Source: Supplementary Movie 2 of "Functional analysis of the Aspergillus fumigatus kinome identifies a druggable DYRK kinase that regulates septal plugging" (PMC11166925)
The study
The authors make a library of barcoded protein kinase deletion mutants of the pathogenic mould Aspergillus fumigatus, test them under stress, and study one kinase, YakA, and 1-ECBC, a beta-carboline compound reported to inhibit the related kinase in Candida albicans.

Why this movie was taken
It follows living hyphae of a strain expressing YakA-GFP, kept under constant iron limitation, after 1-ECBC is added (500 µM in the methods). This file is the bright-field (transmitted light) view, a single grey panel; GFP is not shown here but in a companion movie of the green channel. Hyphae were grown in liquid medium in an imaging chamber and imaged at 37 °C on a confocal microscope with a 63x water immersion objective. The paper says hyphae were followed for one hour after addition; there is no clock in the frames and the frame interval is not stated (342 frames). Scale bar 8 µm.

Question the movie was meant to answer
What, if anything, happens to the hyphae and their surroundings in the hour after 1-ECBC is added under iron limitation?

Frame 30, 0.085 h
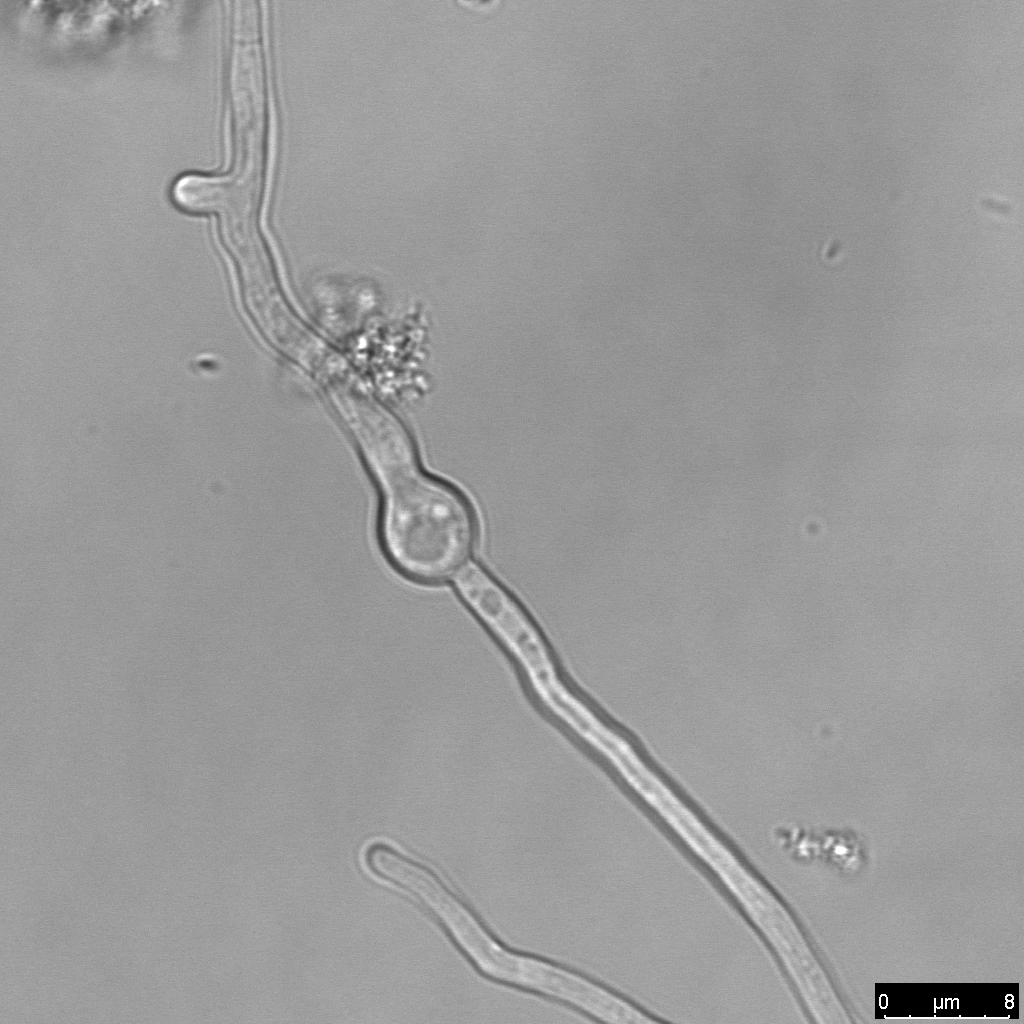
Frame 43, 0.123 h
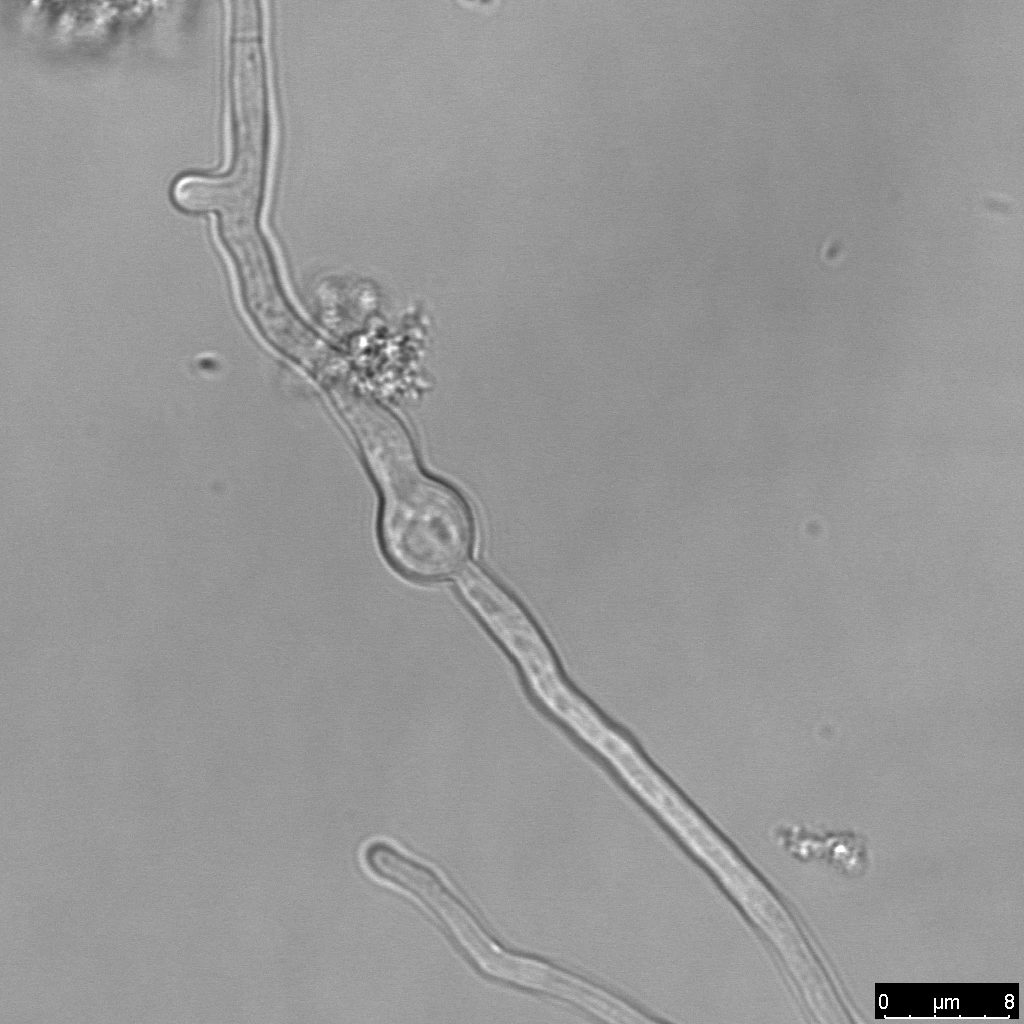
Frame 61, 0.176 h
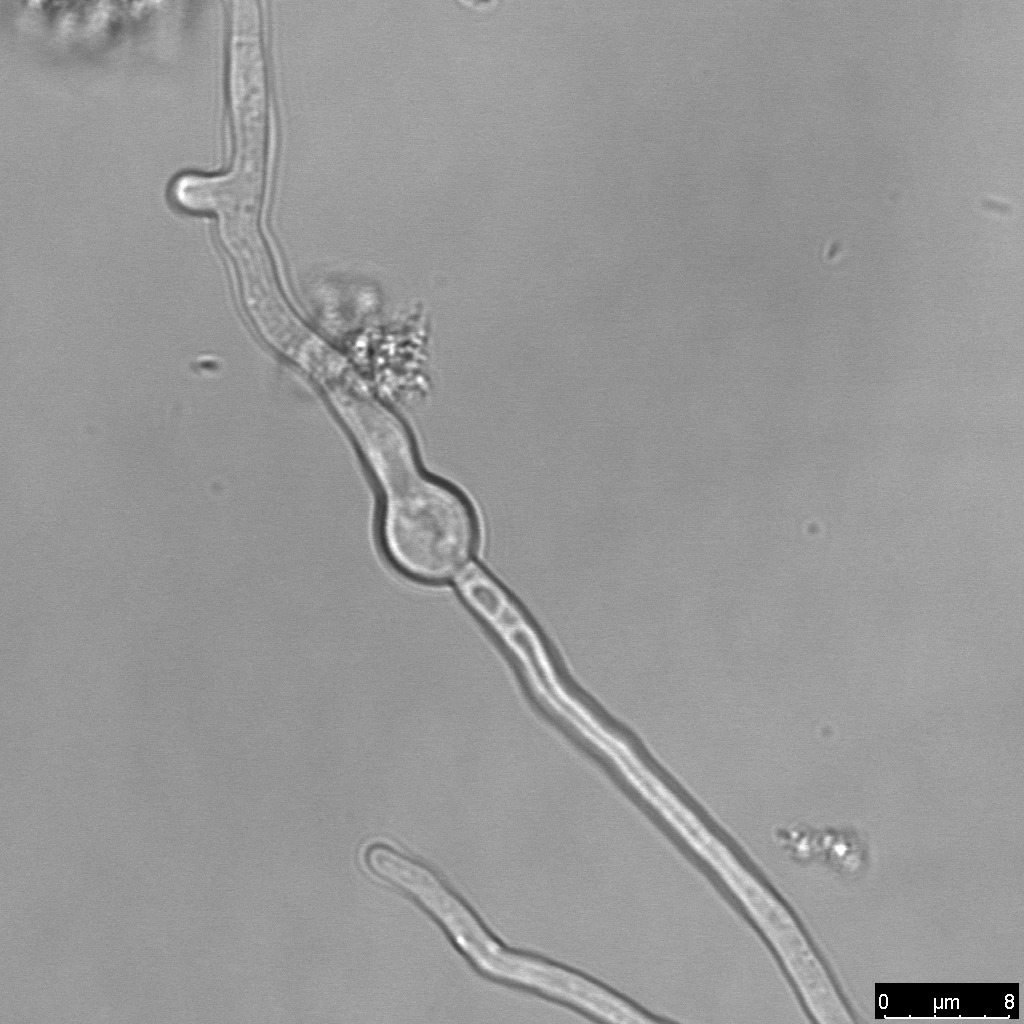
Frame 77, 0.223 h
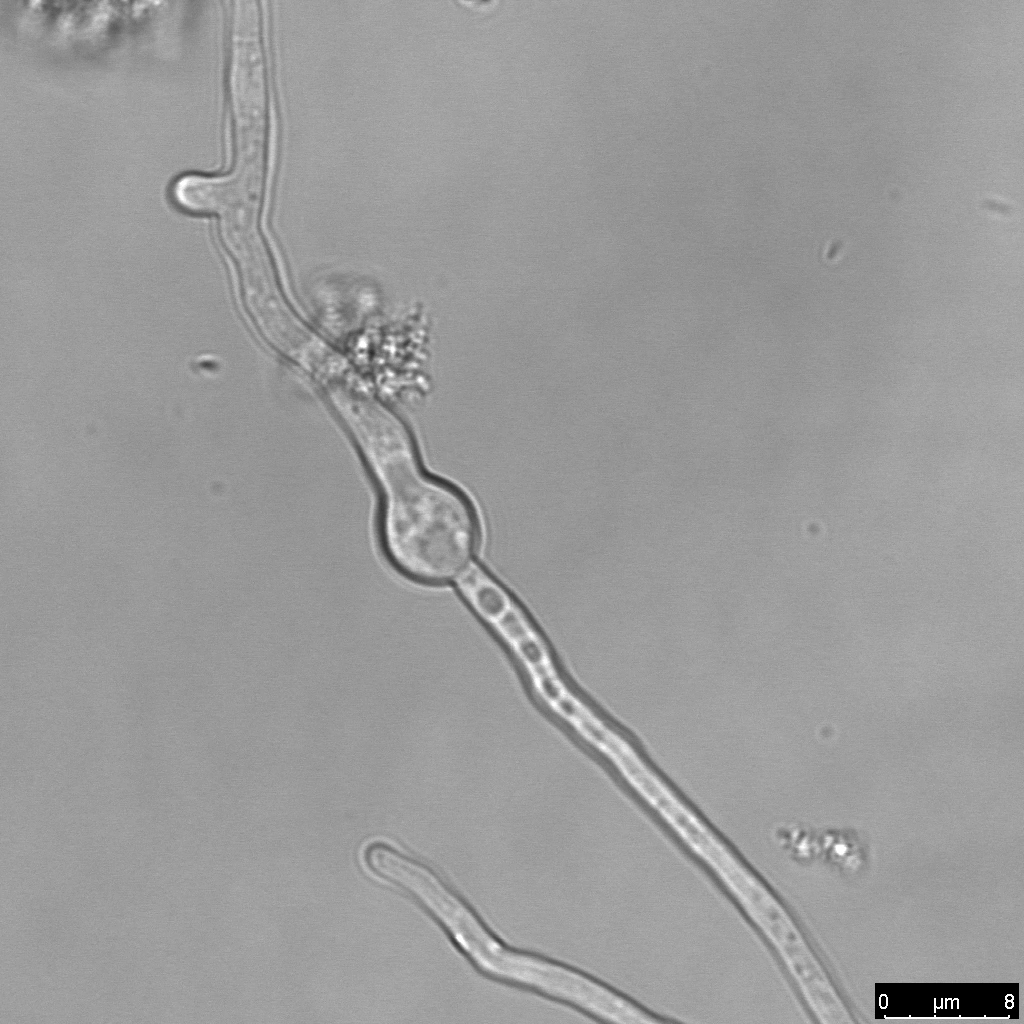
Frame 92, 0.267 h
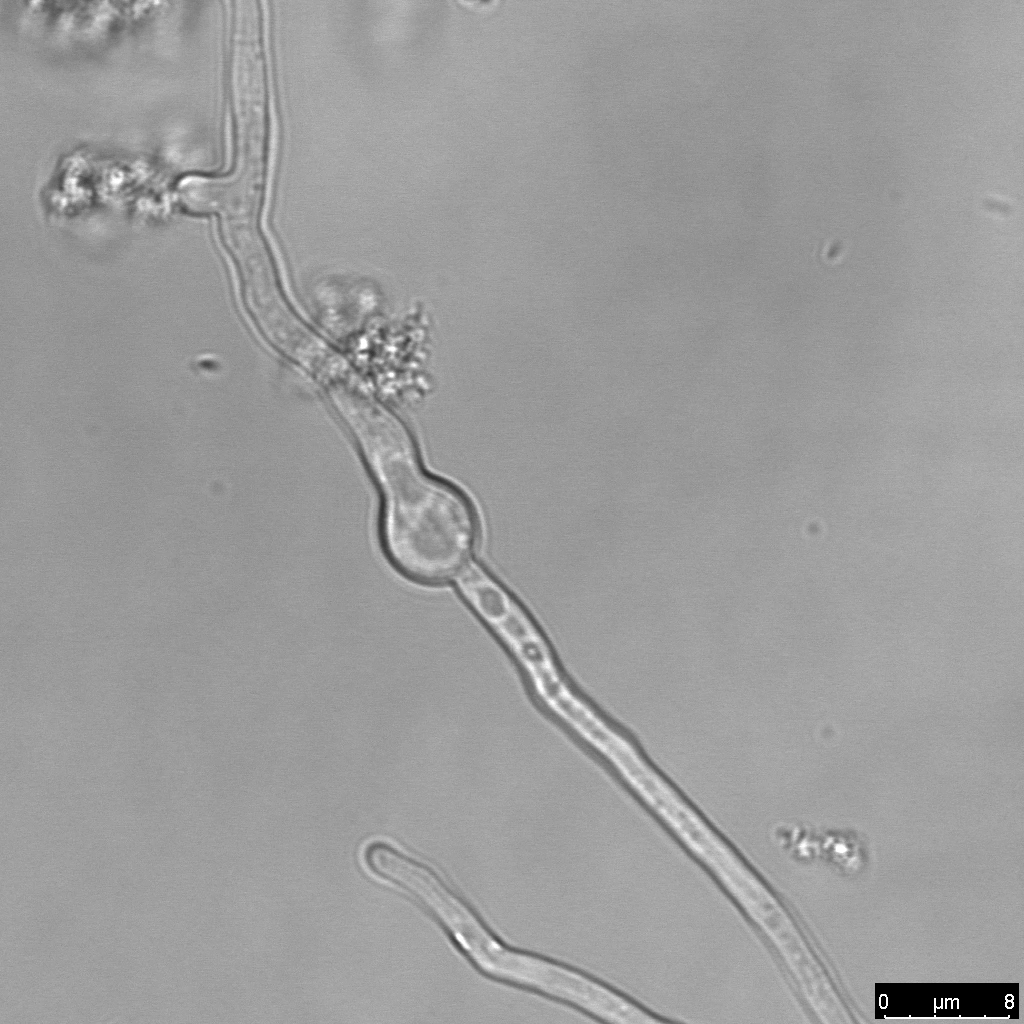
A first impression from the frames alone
Refractile bodies form one after another at a single bend of a hypha, and one is a rod that lengthens. Seen: the bend is clear at the start. A refractile body appears at about 0.02 h, a second at about 0.16 h and a third at about 0.3 h, and all persist to the end. The second is a straight rod that lengthens from about 1.2 to 2.2 µm, mostly by 0.45 h, without any drifting particle being seen to land. No such body forms along the germling. Known: a poorly soluble compound can crystallise on surfaces, and cells can also form crystals or lipid droplets inside. Inference: the bend may act as a nucleation site, through wall chemistry or local uptake and concentration. This differs from the granular aggregates, which arrive ready-made. If the rods are inside the cell, drug or a metabolite would be crystallising within a hypha.

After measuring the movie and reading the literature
Bright bodies appear at one fungal bend
In one of the two mould filaments filmed during an hour with a kinase inhibitor, a single bend gained three or four bright bodies, one lengthening to about 2 µm, and the film cannot show whether they are drug crystals, trapped particles or a change in the cell itself.

What cannot be tested comes first: there is no vehicle movie, wall stain or z-stack, and this is one bend on one of two hyphae in view. Cause, composition and position inside or outside the wall are therefore open.

What is seen is solid. About 10 µm behind a tip that shifts no more than 0.26 µm, the bend is clear at the start. Body 1 brightens at the inner wall from about frame 8 while a control stretch of the hypha dims. A rod at the outer wall is absent at frame 34 and present at frame 56, with a refocus gap between. Body 3 appears at frames 98-110 and a fourth spot later. At similar focus the rod measures 1.09 µm at frame 75, 1.95 at 160 and 2.23 at the end, although defocused frames shorten or lose it. The other hypha gains no persistent body.

The first reader proposed that the bend nucleates crystals. The green movie of the same field complicates this. From about frame 121 fluorescence spreads about 0.8 µm beyond the outer wall, while control strips stay flat. Body 1 has a green pulse that halves between stretches of similar focus, although its refractile body stays. These fit a local change of the cell, perhaps wall remodelling or a stalled outgrowth, at about 38%.

Several measurements go against that reading. No bulge outline appears in bright field at any focal plane available. Debris elsewhere brightens during the same interval as body 1, and the green patch beside the particle that landed on the germling is of similar size. The late rod and body 3 are about as green as one aggregate (29 and 28 against 31), though also little above cytoplasm at 22. Crystal growth (about 28%) and trapped particles (about 20%) therefore remain live; gradual brightening and lengthening argue against the latter.

The paper does not report these bodies. It describes intact hyphae and floating precipitate; Fig. 7B shows the other hypha; Supplementary Fig. 8A shows shorter hyphae with 1-ECBC. The nearest paper opened describes azole-induced carbohydrate patches in this species, at discrete sites but over hours and proven by staining. All that could be new is the compound, the speed and the bend. A z-stack with a wall stain, polarised light and a vehicle control would decide.

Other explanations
1. 1-ECBC crystallising on or in the wall (about 28%). For: 500 µM compound with abundant presumed precipitate; staggered onset; lengthening at near-constant apparent width; late rod and body 3 green (29, 28) close to an aggregate's refractile pixels (31); body 1 brightens in green when debris does. Against: body 1 settles at 13 versus downstream cytoplasm 18-23; the green spread has no refractile counterpart; rod and body 3 are only slightly above cytoplasm (22). Required test (spectrum, polarised light, dead hyphae) not possible.
2. Small precipitate particles caught at the bend (about 20%). For: aggregates drift in and stick; the rod's birth is hidden by a refocus gap; the landed particle gives a similar green patch. Against: body 1 brightens gradually, the rod lengthens over tens of frames, and no mobile particle is seen.
3. Intracellular lipid, drug crystal or Woronin-type bodies (about 10%). For: bodies lie within the outline. Against: fixed to the wall; 2 µm is long for a Woronin body (established knowledge); GFP is not clearly excluded from the rod.
4. Pure focus, drift or display artefact (about 4%). Refocus jumps are real (frames 35-63, 71, 111, 176, 315), but bodies survive them while controls stay flat.

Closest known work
PMC6078979 (opened by keyword), nearest: azoles make A. fumigatus form chitin/glucan patches at defined spots along hyphae, with membrane invaginations up to 3 µm and local increase of a GFP-tagged sensor. Same: discrete wall-linked bodies at chosen spots under a growth-stopping drug. Differs: azole; hours (patches counted at 2, 3 and 5 h); proven by stain. What would be left as new is only the compound, the onset within 20 minutes and the bend, and the resemblance itself is untested here.
PMC8536679 (opened by keyword): 1-ECBC inhibits C. albicans Yak1 and filamentation; no passage on 1-ECBC precipitation found.
PMC12884456 (abstract opening only): AmBisome stops hyphal growth in under 15 min with reorganisation; perimeter lipid-like expansions are in C. albicans.
PMC5261818 (abstract opening only): neutrophil contact makes A. fumigatus form new tips; different trigger.
PMC3469554 (abstract opening only): clofazimine inclusions in macrophages. My searches found no report of 1-ECBC crystals in or on hyphae.

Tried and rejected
Focus artefact: wall-contrast trace, control stretches and matched-focus lengths reject it for the bodies but widen the rod's onset. Duplicate frames: none; one jump at frame 176, a refocus. Green as a crystal test: inconclusive for rod and body 3; for body 1 the evidence points both ways (fades at matched focus, but debris brightens together with it). A check ratios used an upstream point outside the hypha and are inflated about 1.4-fold, so I now quote raw values from a check. The first tip window missed the tip and was redone. Green in single refocus frames is too noisy (SD about 5-7).

